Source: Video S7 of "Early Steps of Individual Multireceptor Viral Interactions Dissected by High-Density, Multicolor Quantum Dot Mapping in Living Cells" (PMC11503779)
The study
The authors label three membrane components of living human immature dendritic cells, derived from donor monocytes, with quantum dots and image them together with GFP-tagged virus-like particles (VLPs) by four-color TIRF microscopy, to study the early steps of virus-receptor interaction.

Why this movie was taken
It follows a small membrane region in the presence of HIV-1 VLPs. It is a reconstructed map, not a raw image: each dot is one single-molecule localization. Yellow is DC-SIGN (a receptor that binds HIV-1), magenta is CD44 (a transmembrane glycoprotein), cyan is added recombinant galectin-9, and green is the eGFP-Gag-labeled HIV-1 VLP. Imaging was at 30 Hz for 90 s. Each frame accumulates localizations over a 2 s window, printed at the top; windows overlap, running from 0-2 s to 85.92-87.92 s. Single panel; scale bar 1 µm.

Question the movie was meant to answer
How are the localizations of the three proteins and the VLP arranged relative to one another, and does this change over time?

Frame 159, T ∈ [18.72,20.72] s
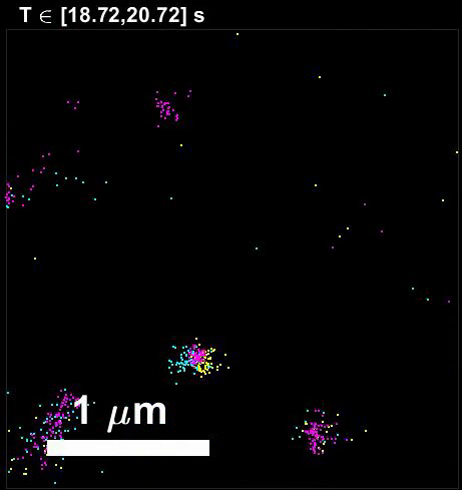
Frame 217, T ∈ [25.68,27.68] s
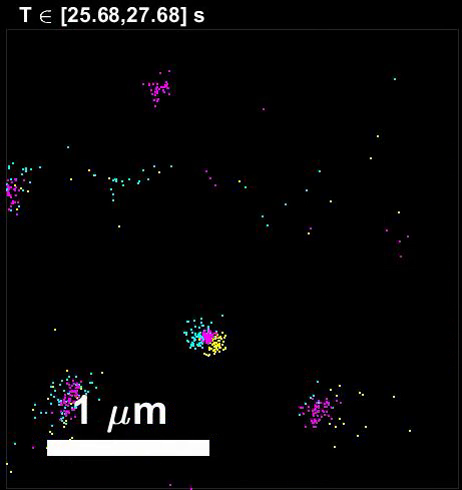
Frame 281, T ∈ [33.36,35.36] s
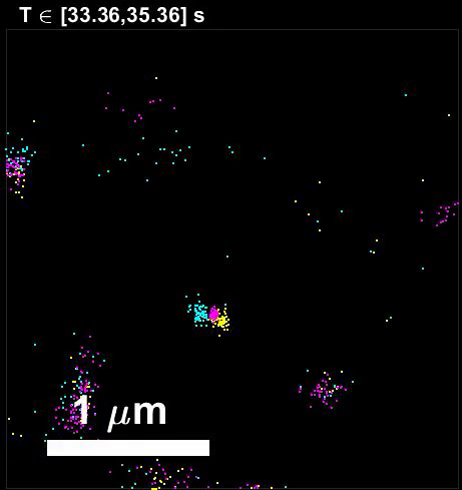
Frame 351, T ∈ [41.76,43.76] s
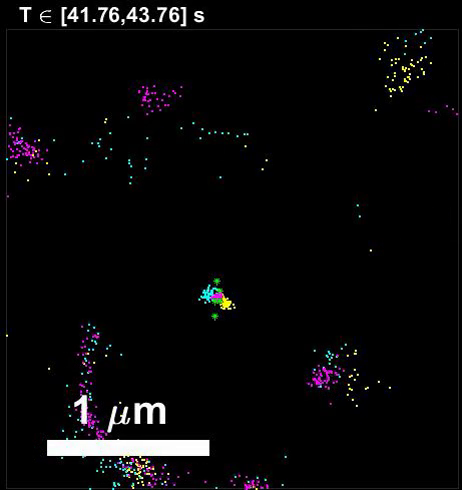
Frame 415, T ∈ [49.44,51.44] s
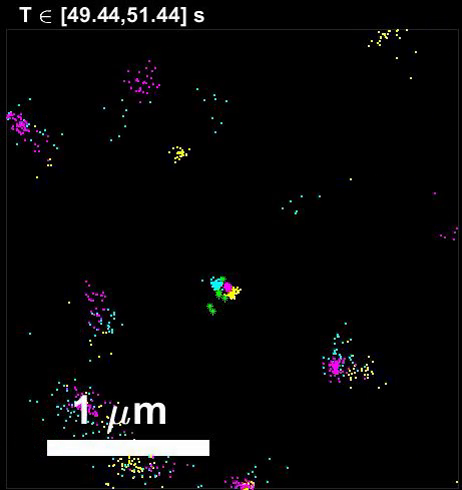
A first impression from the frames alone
The three-part central domain appears to turn slowly as a unit while it travels. Seen: galectin-9, CD44 and DC-SIGN keep their order. By eye on the contact sheets, the line from galectin-9 to DC-SIGN swings from nearly horizontal (roughly 10 degrees around frames 144-165), through about 20-25 degrees (frames 226-308), to about 30-35 degrees (frames 513-616). The spacing between the two flanks stays near 0.1-0.15 µm. The notes describe a preserved order but no rotation. Inference: a fixed colour-channel offset would give a constant vector, so a progressive turn with preserved spacing suggests three labels held on one slowly rotating object or membrane patch, such as a cortex-tethered complex, a vesicle or pit, or a particle. Independent loosely confined neighbours would be less likely to turn this way. Caveat: the early spots are broad, so the early angles are the least certain.

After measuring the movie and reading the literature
Protein trio's line tilts; rotation not shown
In one mapped patch of dendritic-cell membrane, the line joining two of three labelled proteins tilts by about 20 degrees in a minute, but the data cannot tell a turning object from small separate shifts of the labels or a slow drift of one colour channel.

What could not be tested comes first: there is one event, no raw localization table, and no bead map taken during the recording. The cause of the change is therefore open.

In this event a CD44-rich patch on an immature dendritic cell travels across the field with galectin-9 on one side and DC-SIGN on the other. The first reader saw the line between the flanks swing and proposed one rotating object.

The swing is in the map. With hidden pixels treated as missing, the flank line goes from 13±2° to 34±1° between about 18 and 70 s, a net 21° (95% interval 16 to 26). A simulation with fixed geometry and the measured spot widths recovers the true flank angle within 1°, so drawing order and shrinking spots do not make it. A second rendering, si_009, agrees but is the same data. The spacing is not preserved: it grows from 103 to 124 nm.

Whether the trio turns as a unit is undecided. In the middle epoch (frames 307-397) CD44 lies almost on the flank line, and every comparison with that epoch shows the two sides turning by different amounts. All six comparisons that leave it out are compatible with a rigid turn. The case against rotation thus rests on 6 of 30 windows and about 15 nm of CD44 position, within reach of systematic error. A simulated rigid turn fails both of my main tests in only 2.3% of runs, but I chose the epochs after seeing the data. Over all windows a shift of Gal-9 alone fits better than a rigid turn (BIC 645.7 against 651.7); without the middle epoch they are equal in practice (517.9 against 519.3).

A Gal-9-only shift is also what drift of that colour channel would give. The stated registration errors, 80-96 nm per channel, are as large as most separations. Other domains cannot settle it: one changes against, one with, the predicted direction, and none is usable early.

The paper describes contiguous co-diffusion and plots three windows in Fig. 3D, without any angle. It also states that nanoscale diffusion differs between the proteins, which suits separate shifts. Earlier multicolour quantum dot work reports correlated receptor motion and asks for registration better than 20 nm.

Conclusion: a 20° tilt in one event; separate shifts of label centroids are the leading reading at about even odds, and rotation is neither shown nor excluded.

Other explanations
1. Rigid turn of one object or patch (about 20%). For: far better than no change (BIC 651.7 vs 669.9); six of six epoch pairs without C agree with it; end-to-end pair turns +30° and +21°. Against: epoch C; chi2 13.4, 11.2 and 37.0 on 3 df for A→E, A→C and C→E (approximate, 4-10 windows per epoch); spacing grows about 20%.
2. Slow drift of the Gal-9 channel (about 20%). It gives exactly the Gal-9-only shift that fits best. The paper's affine errors are 85, 96 and 80 nm for DC-SIGN, Gal-9 and CD44, so absolute order and spacing are uncertain too. The right domain's Gal-9–CD44 vector changes the opposite way, but only over frames 361-649 and with 30-50 nm spots; the left domain's vector changes in the same sense as drift would predict over about 433-685. In the first half, when the Gal-9 step occurs, no other domain is usable, so drift is not excluded.
3. Static registration error: would need about 46 nm change along roughly 0.8 µm of path; unlikely (inference).
4. Pixel locking: fitted amplitude at most 10 nm at 119 nm, no special strength there; not the trend, but could contribute to epoch C's 11-15 nm CD44 offset change.
5. Draw order and shrinking spots: excluded for the flank angle.
6. Changing 5-10% crosstalk or unresolved dots: cannot be tested; GFP bleed does not explain the rise before about 40 s.
7. Stage drift: cannot rotate a vector. An immobile DC-SIGN spot stays within about 5 px (30 nm), frames 433-685, which limits late DC-SIGN drift only.

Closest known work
Nearest opened: PMC11503779 (source): same event, contiguous co-diffusion reported; left as new is only the measured 20° tilt in one event, cause unknown. PMC3661486 (opened): multicolour quantum dot tracking of receptor pairs and a trimer with correlated motion; says protein-interaction work needs registration better than 20 nm with repeated bead mapping. Same kind of measurement; other receptors and better registration; passages read report no rotation. PMC6410877 (opened): accurate two-colour distances need piecewise affine correction, and registration changes with focus. Abstract only, not opened: PMC9841004 (rotational tracking of anisotropic nanoparticles), PMC12456409 (galectin-9 organizes CD44 on dendritic cells).

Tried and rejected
Occlusion and spot shrinkage as cause. Pixel-phase bias as cause of the trend. Late DC-SIGN or stage drift. My own first conclusion that rigid rotation is rejected: withdrawn, because it depends on epoch C. Other domains as a registration map: failed, broad and sparse spots, unusable in the first half. Simple centroids replaced because they inflate spacing. Frames before 127 set aside as noisy.

